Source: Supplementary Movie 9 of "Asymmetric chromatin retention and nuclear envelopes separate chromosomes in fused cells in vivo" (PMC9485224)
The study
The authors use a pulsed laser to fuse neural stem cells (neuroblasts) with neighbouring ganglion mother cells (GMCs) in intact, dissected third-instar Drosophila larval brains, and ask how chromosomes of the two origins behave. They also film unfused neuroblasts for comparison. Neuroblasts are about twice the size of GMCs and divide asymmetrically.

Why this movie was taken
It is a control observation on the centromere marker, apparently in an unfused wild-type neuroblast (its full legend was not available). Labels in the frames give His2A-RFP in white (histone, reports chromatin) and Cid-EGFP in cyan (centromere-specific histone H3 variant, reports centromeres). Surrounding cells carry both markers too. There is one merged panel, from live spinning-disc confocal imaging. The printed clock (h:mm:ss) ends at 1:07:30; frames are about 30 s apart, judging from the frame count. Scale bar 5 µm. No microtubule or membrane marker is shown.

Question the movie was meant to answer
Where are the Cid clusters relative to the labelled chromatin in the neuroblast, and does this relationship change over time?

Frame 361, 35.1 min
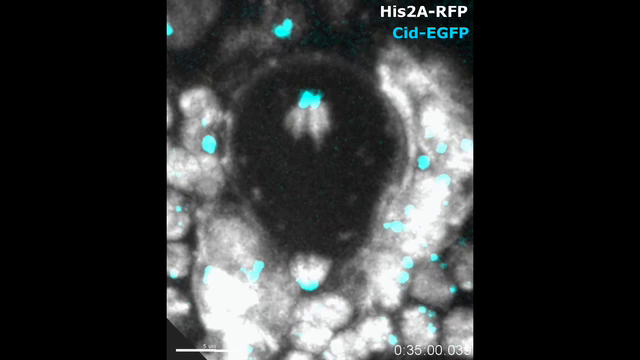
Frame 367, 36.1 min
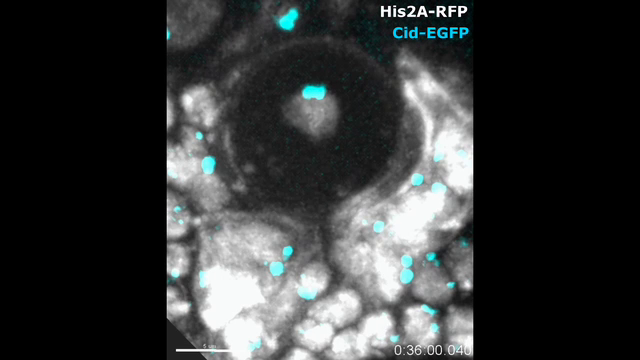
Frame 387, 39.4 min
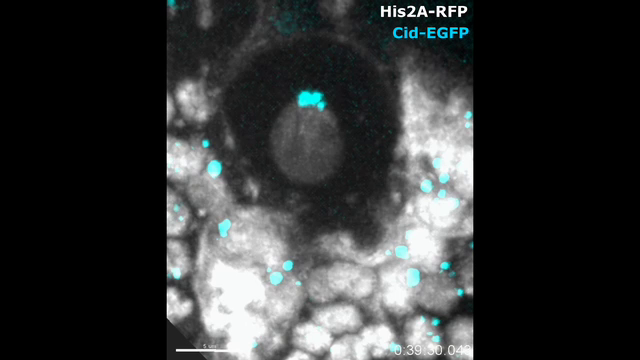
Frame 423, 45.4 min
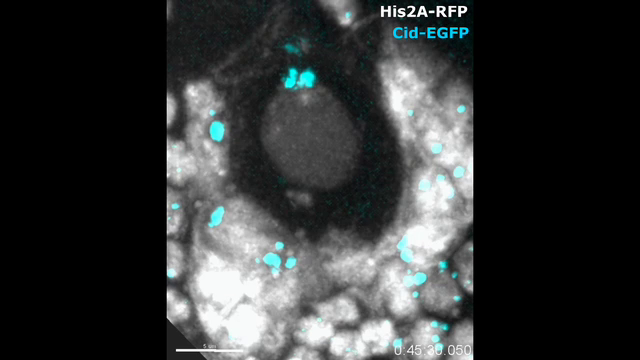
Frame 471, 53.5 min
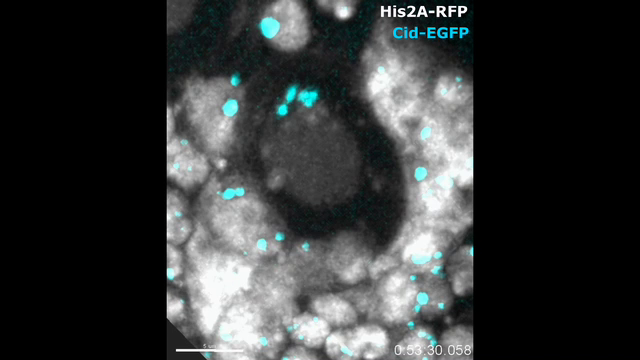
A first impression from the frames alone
The Cid cluster projects beyond visible His2A before any nucleolus-like haze appears. Seen: from 39.4 to about 52 min the Cid spots form a knob and then a small chain pointing away from the nucleus. The outermost spot at 46-52 min lies roughly 2 µm past the visible His2A tip. No diffuse Cid haze is evident beside it until about 54 min. Inference: a neighbouring nucleolus therefore may not fully explain the offset. Centromeres could be drawn out in a narrow, histone-poor nuclear protrusion by an apical microtubule tether, or the envelope could have re-formed around centromeres held close to the centrosome. Bright Cid overlay and dim His2A could exaggerate the gap.

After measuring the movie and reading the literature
Centromere cluster caps the new neuroblast nucleus
In the one fly neural stem cell filmed, the centromeres cap the tip of the new nucleus after division, and one small spot lies about half a micrometre further out than usual for roughly four minutes, but the movie cannot show whether a thin nuclear tip encloses it because the colour overlay hides the chromatin beneath.

The decisive tests could not be run: this movie is one cell without an envelope, DNA or microtubule marker, and no opened movie (0 of 4) shows Cid with histone in early G1.

When a neuroblast divides, its centromeres lead the chromatids to the pole. Here they stay there: from telophase the Cid spots cap the apical end of the new nucleus and loosen into a short chain. Does the cap stand clear of the chromatin, as if on a stalk?

Mostly not visibly. From the centre of the outermost resolved spot to the half-maximum His2A edge is 0.65-0.73 µm in anaphase and telophase, 0.65-0.88 µm in frames 372-423, and 0.57-0.78 µm in the interphase before division. Display widens the impression: inside the spots red falls to cytoplasm level or zero, so histone there is hidden.

One small spot exceeds this, at 1.16-1.31 µm in 7 of 9 time points from about 46 to 50 min. The excess, about 0.5 µm, is some two camera pixels. The "2 µm" is an overestimate; the far edge of the overlay reaches at most 1.8 µm.

Some measurements go against an ordinary cap. The spot is small, so its drawn size does not explain its distance. Signal between spots is mostly intermediate (42-60, against cytoplasm 22-29 and nucleus 62-73) but is at cytoplasm level at frame 423 and below half-maximum at 447; apical of the outer spot it is always at cytoplasm level. And anaphase is not a pure display control, since centromeres truly lead there.

The first reader was right on timing: the Cid haze does not rise above background until roughly 55-58 min, and the same measure finds it afterwards. A nucleolus is a poor account of the earlier knob. A polarised cap left from anaphase suffices for all but the one spot; a microtubule-drawn tip for that spot is untested.

The paper reports apical Cid, its loss in colcemid and cnb RNAi, and uses this movie to say Cid stays with chromatin. Its discussion and a reviewer name Rabl. It shows no early G1 and no such offset. Movies 8, 10 and 11, one cell each, repeat only the apical position and its microtubule dependence. The nearest other papers opened concern reduced clustering with lamin folds, and envelope resealing.

Lamin and Cid imaged together in the first 15 min after division would settle it.

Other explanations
1. Thin microtubule-drawn nuclear protrusion with one centromere. For: nucleus tapered towards the cluster at 42-50 min; the outer spot exceeds baseline in 7 of 9 time points; published apical position needs microtubules. Against: excess of about two camera pixels, one spot, one cell; no marker. About 15%. Untested, not refuted.
2. Nucleolus hides histone. For: a histone-poor Cid haze appears from about 55-58 min. Against: absent on the same measure in the claimed window, and material just basal of the cluster is at nuclear level (60-86). About 4% here; the first reader's doubt is supported.
3. Envelope re-formed with centromeres outside it. For: none direct. Against: signal between the spots mostly above cytoplasm; the paper's statement that Cid stays with chromatin. About 3%.
4. Foreign spot or depth overlay. Imaris was used; slice or projection is not stated. The outer spot moves with the cluster, by eye only. About 3%, and depth may distort the distance under any reading.

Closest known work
PMC9485224 (source, opened): nearest. Same cells, same apical microtubule-dependent Cid cluster, Rabl discussed. What is left as new is only the early-G1 distance of one spot in one cell, unexplained.
PMC13286369 (passages opened): cites the source for apical Cid clustering in wild type; asp or Sas4 loss reduces clustering and gives lamin invaginations. Differs: fixed late G2/prophase, inward folds, no apical spike in the passages read.
PMC8491657 (passages opened): neuroblast envelope reseals about 200 s after anaphase onset and nuclear size stabilises at about 480 s. Differs: passages read do not treat centromeres.
PMC3448598, PMC4852514 (abstracts only): centromere-nucleolus links, relevant to the later haze.
PMC11586520 (abstract only): lamina distortion where asters form in emerin-mutant germline stem cells; precedent for rival 1.

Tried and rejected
Reading His2A under the Cid spots: impossible, red is clipped. First profile crop missed the top of the cluster; redone in checks. The half-maximum distance becomes threshold-dependent at frame 453, where dim inter-spot signal joins the nucleus, so the drop after frame 450 is not claimed as a snap-back. Jupiter intensity around Cid in Movie 8 failed: the window caught text and another cell; numbers discarded, images only cited. Nucleolus as cause in this window: not supported. One previous-interphase time point (frame 160) failed segmentation in a check.

